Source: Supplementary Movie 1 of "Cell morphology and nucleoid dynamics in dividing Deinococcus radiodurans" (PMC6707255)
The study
The authors use spinning-disk time-lapse and super-resolution microscopy to follow cell shape and the nucleoid (the compacted bacterial DNA) through the cell cycle of Deinococcus radiodurans, a relatively large spherical bacterium (about 2 µm in diameter).

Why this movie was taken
It is part of the basic description of the cell cycle, before the nucleoid is examined. Live, exponentially growing cells were stained with the membrane dye Nile Red (shown in grey), which labels the whole cell membrane, including the septa (the partitions between cells). DNA is not labelled. The cells lie on a nutrient (TGY2x) agarose pad with air holes, kept at 30 °C, with no drug treatment. Single panel; each frame is a single spinning-disk confocal plane taken at very low 561 nm laser power, one every 10 min for 4 h (25 frames). Scale bar 2 µm according to the legend.

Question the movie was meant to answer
How do the outline, size and septa of the cells change as they grow and divide, in what order, and how long does each stage take?

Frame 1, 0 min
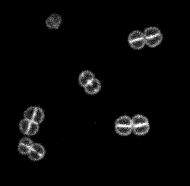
Deinococcus radiodurans is a thick-walled coccus that grows and divides while its sisters stay attached, so it normally lives as pairs (diads) and fours (tetrads). In cocci of this kind, FtsZ directs membrane and wall synthesis inward to build a septum, and successive division planes are roughly perpendicular. Nile Red reports membrane only: a septum shines more than the outer envelope because it brings two membranes close together. The movie will follow how growth, septum closure and separation are ordered and timed. It cannot show DNA or FtsZ directly.

The population is unsynchronised, as expected in exponential growth. Most diads are well into division: each sister carries a bright septum from the shared junction to its far side, at right angles to that junction, so these units are becoming tetrads. Sisters are at matching stages, as cells born together would be. One of the lower-left cells has a septum fainter at its middle, perhaps not yet closed.

The central diad is younger. Its cells have no full partition, but membrane is concentrated at the junction and at both distal poles, probably septa starting from opposite edges. The isolated dim cell lacks a clear rim, so it may be cut near its top, and its stage is uncertain.

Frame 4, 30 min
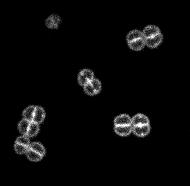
Growth, septum closure and the start of the next division run in parallel. In the lower-left cell whose partition looked incomplete, the septum becomes a continuous line within about 10 to 20 min, so closure in this plane is probably finished. The central diad is slower: septa extend from the junction and from the distal edge, most clearly in the lower cell, yet a gap remains at 30 min. Building one partition therefore takes longer than this interval. Opposed ingrowths fit the "closing door" septation described for this species [PMC12203958], but a ring cut by one optical plane would look similar.

The partitioned cells enlarge mainly across their septa, by roughly a tenth in width, and the outlines of the lower-right and upper-right tetrads gain about 17% in area. Both daughters thus gain volume while still joined, probably through wall synthesis around them. In the lower-right tetrad's right-hand pair, membrane already thickens at mid-septum and at the facing outer walls from about 10 to 20 min, at right angles to the finished septum, so the next septa are probably starting. The upper-right and upper lower-left septa show similar central spots by 30 min. The lower-left tetrads, now larger, have come into contact.

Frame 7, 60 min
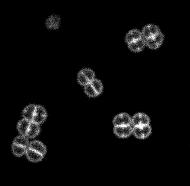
Division cycles are overlapping: cells build their next septa while their last daughters are still joined. In the lower-right tetrad's right-hand pair, the foci at mid-septum and at the facing outer walls brighten and begin to project inward. The left-hand pair gains the same paired sites at about 40 to 50 min, 20 to 30 min behind. They mark a new plane at right angles to the last septum, as known for this species, where each daughter septates from the centre of the old septum and from the middle of its outer wall [PMC12203958]; FtsZ probably directs this ingrowth. The upper-right tetrad thickens at the same places. Peripheral splitting may accompany it, since the outline is becoming notched at the septum ends, but the daughters remain attached.

In the central diad the lower cell completes its septum by about 40 min. Its upper sister still has only a faint line across the gap at 60 min, so sisters are not strictly synchronous. Counting from the ingrowths already present at 0 min, closure takes at least 40 min in one and more than 60 min in the other. The other tetrads keep enlarging, while the dim cell shows no clear growth.

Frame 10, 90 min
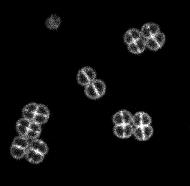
The paired foci are indeed new septa: the lower-right tetrad is turning into an eight-cell group. In its right-hand pair, membrane grows inward from the outer wall and from the middle of the old septum until the partitions look continuous by about 90 min, some 60 to 80 min after the first foci. The left-hand pair follows 10 to 20 min behind, its new septa fainter and still incomplete. These septa lie at right angles to the last ones and parallel to the original junction, so division alternates between two planes and the group spreads as a sheet.

The upper-right tetrad and the upper lower-left tetrad are at mixed stages of the same step. The lowest tetrad shows only early thickenings at mid-septum and outer wall, clearest in its right-hand pair at 90 min. The central diad becomes a tetrad as the upper sister's septum closes at about 70 to 80 min, 30 to 40 min after the lower one. The lower cell, closed since about 40 min, has enlarged without starting another septum, so a growth phase separates closure from the next visible initiation. The dim cell still neither grows nor divides; it may be inactive.

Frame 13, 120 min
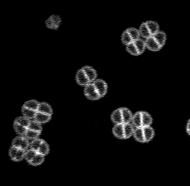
Most of the second-plane septa finish closing in this interval, so several tetrads are becoming eight-cell groups. In the lower-right and upper-right groups, all partitions look continuous by about 110 min, and the new compartments keep enlarging. The previous septa now look dimmer than the new ones, and the notches at their ends deepen. Daughter walls are probably peeling apart from the periphery and rounding, although the cells stay attached.

The lower-left tetrads show the same sequence at different phases. The upper one closes its right-hand septum first and its left-hand one by about 120 min; the middle one follows, its left septum perhaps still incomplete. In the lowest, membrane thickens at the old septa and the facing outer walls, yet a gap remains after 30 min, again showing that closure is slow.

The central tetrad is still mainly growing. Faint thickening in its lower cell, the first to close, at mid-septum and outer wall may mark its next division. The dim cell remains inactive.

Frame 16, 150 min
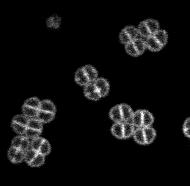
The older octets are now mainly maturing and growing. In the lower-right group, the previous septa have lost their sharp shared line, and the once-aligned newest septa are offset where the two halves of each former tetrad meet. Each two-compartment unit is rounding into a diad, probably as wall hydrolysis splits the old septum from its edges, but the diads stay in contact. The outer envelope and the newest septa of this group keep their Nile Red signal while the old left-hand septum dims, so the loss is local, as expected if its two membranes are moving apart, rather than general bleaching.

Closure continues elsewhere: the middle lower-left tetrad finishes its left septum by about 140 min, and the lowest tetrad's right-hand pair by about 140 to 150 min, some 50 min after the first thickenings. Its left-hand pair still has gaps.

In the central tetrad, the lower cell is now clearly in its next division, with membrane spreading sideways from mid-septum and thickening at facing walls. The first foci came at about 110 to 120 min, roughly 70 to 80 min after its last closure. Its sister lags again, showing only faint foci by 150 min. The dim cell remains unchanged.

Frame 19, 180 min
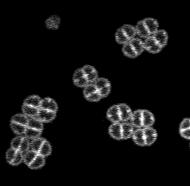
The lower-right octet is starting another division round while its diads remain attached. From about 160 to 180 min, membrane concentrates at mid-septum and at the facing outer walls, most clearly in the lower-right diad, with weaker foci in the others. These sites predict septa at right angles to the last ones, so the plane is alternating back. The parent pair first showed such foci at about 10 to 20 min, giving roughly 140 to 160 min between initiations. The lower-right diad of the upper-right group shows comparable foci by 180 min.

In the central tetrad, the lower cell's left compartment is more advanced than its right, but its septum is still thin near mid-length at 180 min, so closure is not yet certain. Ingrowth in the upper sister becomes distinct by 170 to 180 min, preserving its delay. The lowest lower-left tetrad's left-hand septa look nearly continuous by 180 min, 30 to 40 min after the right-hand pair.

All groups keep growing at close to their earlier pace, their outlines gaining about 30% in area per hour. Clefts between diads deepen in the upper-right group, consistent with continued wall splitting, but none detach. The dim cell remains unchanged.

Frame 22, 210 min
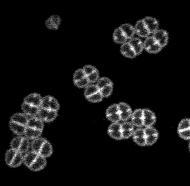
Another division round is spreading through the octets, but growth is beginning to slow. In the lower-right group, all four diads now have paired ingrowths at mid-septum and facing outer walls. The lower-left diad joins clearly by about 190 min, so these cousins start within roughly 10 to 20 min of each other. The projections lengthen, but gaps remain after 30 min. The upper-right group's lower-right diad progresses similarly, while its neighbours show only weak foci. Over these 30 min the groups' outlines gain only about 6 to 9% in area, against 12 to 17% in the previous 30 min.

The central tetrad's lower cell finishes first: its left compartment has a continuous septum by about 190 min, its right by about 200 to 210 min. The upper sister's septa are nearly across by 210 min.

In the lower-left cluster, the upper tetrad's right-hand diad starts new foci around 190 min, and the middle tetrad's right-hand diad follows by 210 min. The lowest tetrad mainly enlarges, consistent with its later closure. A dividing cell edging into view beside the lower-right group, probably carried by growth outside the field, has a septum across its visible part by about 200 min. The dim cell remains unchanged.

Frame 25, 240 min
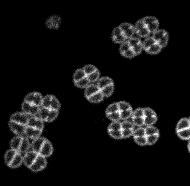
Growth has now slowed sharply in every group while septation continues. The groups' outlines gain only 10 to 14% in area between 180 and 240 min, and about 4% in the last 30 min, against roughly 30 to 40% per hour before. The small, uncrowded central group slows as much as the large ones, so contact between cells is unlikely to explain it; nutrient or oxygen supply, light or dye stress are possible, and the movie cannot separate them.

In the lower-right octet, one diad is close to completing a further round while still attached: its ingrowths nearly meet in the right compartment at 240 min, while a fainter stretch remains in the left, about 70 to 80 min after initiation. The previous septa looked continuous by about 90 min, so this lineage needs at least about 150 min from closure to closure. The other three diads keep extending ingrowths, but gaps remain.

The central tetrad becomes an octet as the upper sister finishes its septa by about 220 to 230 min, 20 to 30 min behind the lower cell. In the upper-right group, the lagging diads now gain distinct mid-septum and wall foci, clearest in the lower-left diad from 220 min. The upper lower-left tetrad's left-hand diad initiates too, while the lowest tetrad shows no clear new ingrowth. No diads detach, and the dim cell neither grows nor divides over the 4 h.

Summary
*D. radiodurans* coordinates growth and division while its daughters stay joined. Each compartment enlarges, builds a septum inward from opposite sites, and keeps growing after closure. Before the daughters part, the next septum starts at right angles to the last, beginning at mid-septum and the facing outer wall, as described for this species [PMC12203958]. Septation and wall splitting therefore overlap in one group.

The lower-right tetrad began with closed septa, started the perpendicular set at about 10 to 20 min in one pair and 40 to 50 min in the other, and was an octet by about 110 min. It began another round, back in the original orientation, at 160 to 190 min; by 240 min one diad was close to repartitioning. The central diad became a tetrad by about 80 min and an octet by 220 to 230 min. The lower-left tetrads ran through the same sequence at other phases. Older septa dimmed and notched from their edges as the units they joined rounded, probably through wall hydrolysis, but nothing detached. Every group grew steadily for about 3 h, then slowed sharply. One dim cell never grew or divided. FtsZ's role here comes from other work.

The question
The movie answers this partly: order clearly, timing approximately. A compartment enlarges with no new septum, starts paired ingrowths (30 and 180 min), closes them (120 min, and the central lower cell by 210 min), then grows as a diad while the older septum notches and its units round. From first foci, closure took about 50 to 90 min. Closure to the next visible initiation took roughly 70 to 80 min in the central cells, and closure to closure about 140 to 170 min. For the first 3 h the outlines gained roughly 35% in area per hour, a doubling in about 2.3 h, so growth and division were nearly balanced. The 0, 120 and 240 min frames show the plane alternating.

Ten-minute sampling, noise and a single plane blur the start and end of closure. They also prevent reliable volumes and hide septa parallel to the plane. Full separation was never seen.

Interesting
Sister delays persisted. The central upper cell closed 30 to 40 min after its sister in the first round and 20 to 30 min after it in the second. Daughters may inherit size or cycle phase. Confidence is moderate for the delay, low for the cause, with one pair. Tracking many lineages in 3D would test it.

New septa start in both daughters at the same point, the middle of their shared septum (30 and 180 min). The old septum may leave a positional mark, or both daughters may simply choose the same geometric midpoint. In other work on this species, DivIVA marks old and new division sites and FtsZ rings form in DivIVA-free zones, which its authors propose as a memory of the plane [PMC10100863]. The pattern here is well supported, the mark untested. Imaging FtsZ, DivIVA and the nucleoid in misshapen or asymmetrically divided cells could separate these.

Growth fell to 10 to 14% in area over the last hour in all four groups, including the small central one, while ingrowths kept forming. Closure in the lower-right octet, 60 to 80 min in its second round, was unfinished or barely finished after 70 to 80 min in the third, so it slowed little if at all. Crowding by contact is an unlikely cause; nutrient or oxygen limits, light or dye stress could contribute, and growth out of the plane could hide some enlargement. Confidence is high for the slower spread in this plane, low for the cause. Varying light dose, dye and pad supply, with 3D volumes, would test it.

